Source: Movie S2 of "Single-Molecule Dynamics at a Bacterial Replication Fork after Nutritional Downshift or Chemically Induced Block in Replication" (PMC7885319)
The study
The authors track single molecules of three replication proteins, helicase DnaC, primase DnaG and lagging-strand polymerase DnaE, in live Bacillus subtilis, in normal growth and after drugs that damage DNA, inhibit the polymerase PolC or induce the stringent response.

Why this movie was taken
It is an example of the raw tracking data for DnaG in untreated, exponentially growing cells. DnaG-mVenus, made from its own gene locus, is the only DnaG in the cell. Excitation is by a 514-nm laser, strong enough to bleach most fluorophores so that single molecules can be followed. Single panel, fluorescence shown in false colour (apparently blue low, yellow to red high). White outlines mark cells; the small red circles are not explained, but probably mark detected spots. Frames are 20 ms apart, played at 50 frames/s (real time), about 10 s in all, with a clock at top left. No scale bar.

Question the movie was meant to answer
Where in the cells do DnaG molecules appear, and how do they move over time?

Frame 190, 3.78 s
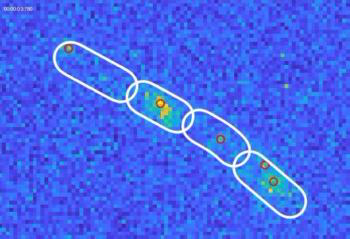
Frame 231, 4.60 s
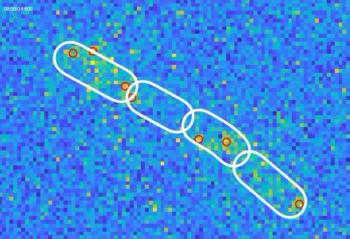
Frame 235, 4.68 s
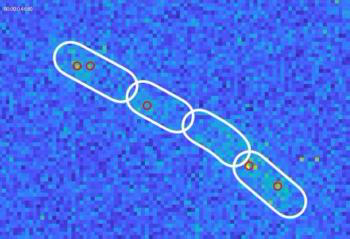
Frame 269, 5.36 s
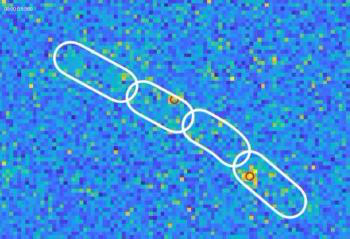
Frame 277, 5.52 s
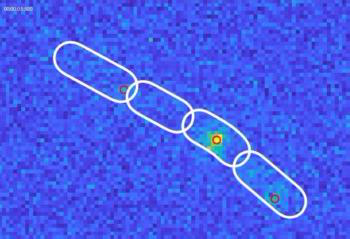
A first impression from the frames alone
Fourth-cell DnaG site is revisited over about 6.5 s, well beyond the two noted holds. Seen: markers fall within about one to two camera pixels of one place in sheet frames at 2.84, 3.70, 3.78, 4.26, 4.68, 5.12, 5.98, 7.68 and 9.40 s. DnaG is seen at both cell ends in between. The summary proposed a repeat site only for 5.54 to 5.76 and 6.04 to 6.14 s. Inference: one long-lived docking site, perhaps a fork, may be sampled many times while primase exchanges. Caution: some of these times are consecutive visits or passages, and the notes record drift through this region at 7.70 and 8.20 to 8.24 s.

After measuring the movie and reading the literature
Primase "revisit" spot matches ordinary random diffusion
In one bacterium, primase molecules do show up near the same mid-cell point on many occasions, but simulated molecules diffusing freely in a cell of that size return to some point about as often, so this movie gives no good evidence of a lasting docking site.

The decisive test, a replisome marker in the same cell, cannot be run: none was imaged. What can be tested is whether DnaG returns to this place more than chance allows. In the one cell examined, it does not clearly do so.

The observation is sound. In 9 of 9 listed frames a marker lies within 1.3 camera pixels of one point just past mid-cell. I found no drift, pixel snapping or repeated frames. Over the whole movie the point is occupied in 59 of 500 frames, from frame 6 to 497, and 32 of 42 stays last one frame.

Such returns are expected. The cell holds 695 localisations in about 350 short tracks. The test proposed by the first reader, distances between localisations more than 0.5 s apart, was run against simulated diffusion: 6.3% of pairs are closer than 1.5 pixels, against 6.5-7.6% in all 9 simulated settings. The busiest spot anywhere is visited in 20 half-second bins (simulated 19.5-20.2) and holds 45 markers within one pixel (simulated 40-47). An observer looking for the busiest spot would find one like this in a cell without sites.

Some results lean the other way. At this exact point, 45 markers fall within one pixel against 25-31 simulated (p = 0-0.02), and the excess survives removal of the two known holds. The point was chosen after viewing, so these values overstate the case. One surrogate gave a 12-17% long-lag excess; a second and the simulation did not. The tests have little power for ten or fewer visits. A weak fork therefore remains possible (about 12%).

The companion DnaC movie shows what a persistent site looks like with the same code: two foci in 437 and 467 of 500 frames. DnaG may be sparser at a fork, so this speaks against a heavily occupied site, not a rarely used one. No second DnaG movie exists.

The authors already describe this movie as DnaG throughout the cells with barely detectable accumulations and infer brief capture at forks from a diffusing pool (Fig 3C/D). All main and supplementary figures were viewed; none analyses revisits in a single cell. In E. coli, PMC5403216 reports frequent polymerase exchange on a stable helicase.

So the markers are seen, the docking site is untested, and nothing here needs it. The claim covers one cell only. Timing carries a caution: Methods state both 20 ms and 23 frames per second.

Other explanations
(1) Weak, intermittently occupied fork sampled by exchanging DnaG: about 12%. For: the local excess at 1 px (track-shift p = 0.006-0.05), which remains without frames 276-310 that contain the two known holds (42 vs 22.6, p = 0.002); top 1% of grid positions for markers within 1 px and top 4% for half-second bins; the sheet-frame maximum by a finer grid is 12, 0.6 px away (shuffle p = 0.015). Against: all these are uncorrected for choosing the place; at 1.33 px p is 0.05-0.30 and for time bins 0.02-0.22; no peak in mean intensity along the axis; no marker. (2) One long-lived, repeatedly occupied site as stated: about 2%. Against: DnaC foci found by the same code fill 437 and 467 of 500 frames; DnaG's share of cell-4 markers at the place changes from 6.2% before frame 143 to 12.8% in frames 143-275 and 6.2% after 310. A site used only now and then by one dim molecule need not look like DnaC, so this control limits the strong version only. (3) Pixel snapping, hot pixel or drift: about 1%; not seen. (4) Uneven but static density such as the nucleoid: possible, not separated from (1).

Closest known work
Nearest: PMC7885319 (source, opened). Same: same cells and protein, and the general idea that DnaG comes and goes at forks from a diffusing pool. Different: no test of returns to one place in one cell. PMC5403216 (opened, primase/DnaG passages): in E. coli Pol III* exchanges frequently while DnaB stays; the passages read report no DnaG exchange measurement. PMC5419744 and PMC6614839 (search openings only): polymerase turnover in vitro; dynamic Rep association. Left as new: nothing established; only a negative test of revisits in one cell. Five searches showed no paper on repeat primase visits to one site.

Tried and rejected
Two earlier ring detectors missed faint rings and were replaced. Null results disagree: a surrogate permuting across-axis position separately gave a 12-17% long-lag pair excess (z 3.9-6.1) although it passed its own calibration; shifting whole tracks inside the cell gave 1.5% (z 0.4); simulation gave none. In the first surrogate, cells 1 and 3 also exceed at some lags, only 1,211 of 13,598 close pairs lie at the place. Other cells also have high values: cell 3 grid maximum of 68 localisations vs 48.5 (p < 0.02), cell 2 sheet maximum 9 (p = 0.03), so such peaks are not special to cell 4. The first simulation took steps from links capped at 2.6 px, hence underestimated mobility, and used one cell size; a check repeats it with larger steps, a slow fraction and three sizes. Power (first surrogate): injected sites detected in 87% of runs at 20 three-frame visits, 20% at 10, 7% at 5; a weak site could be missed.

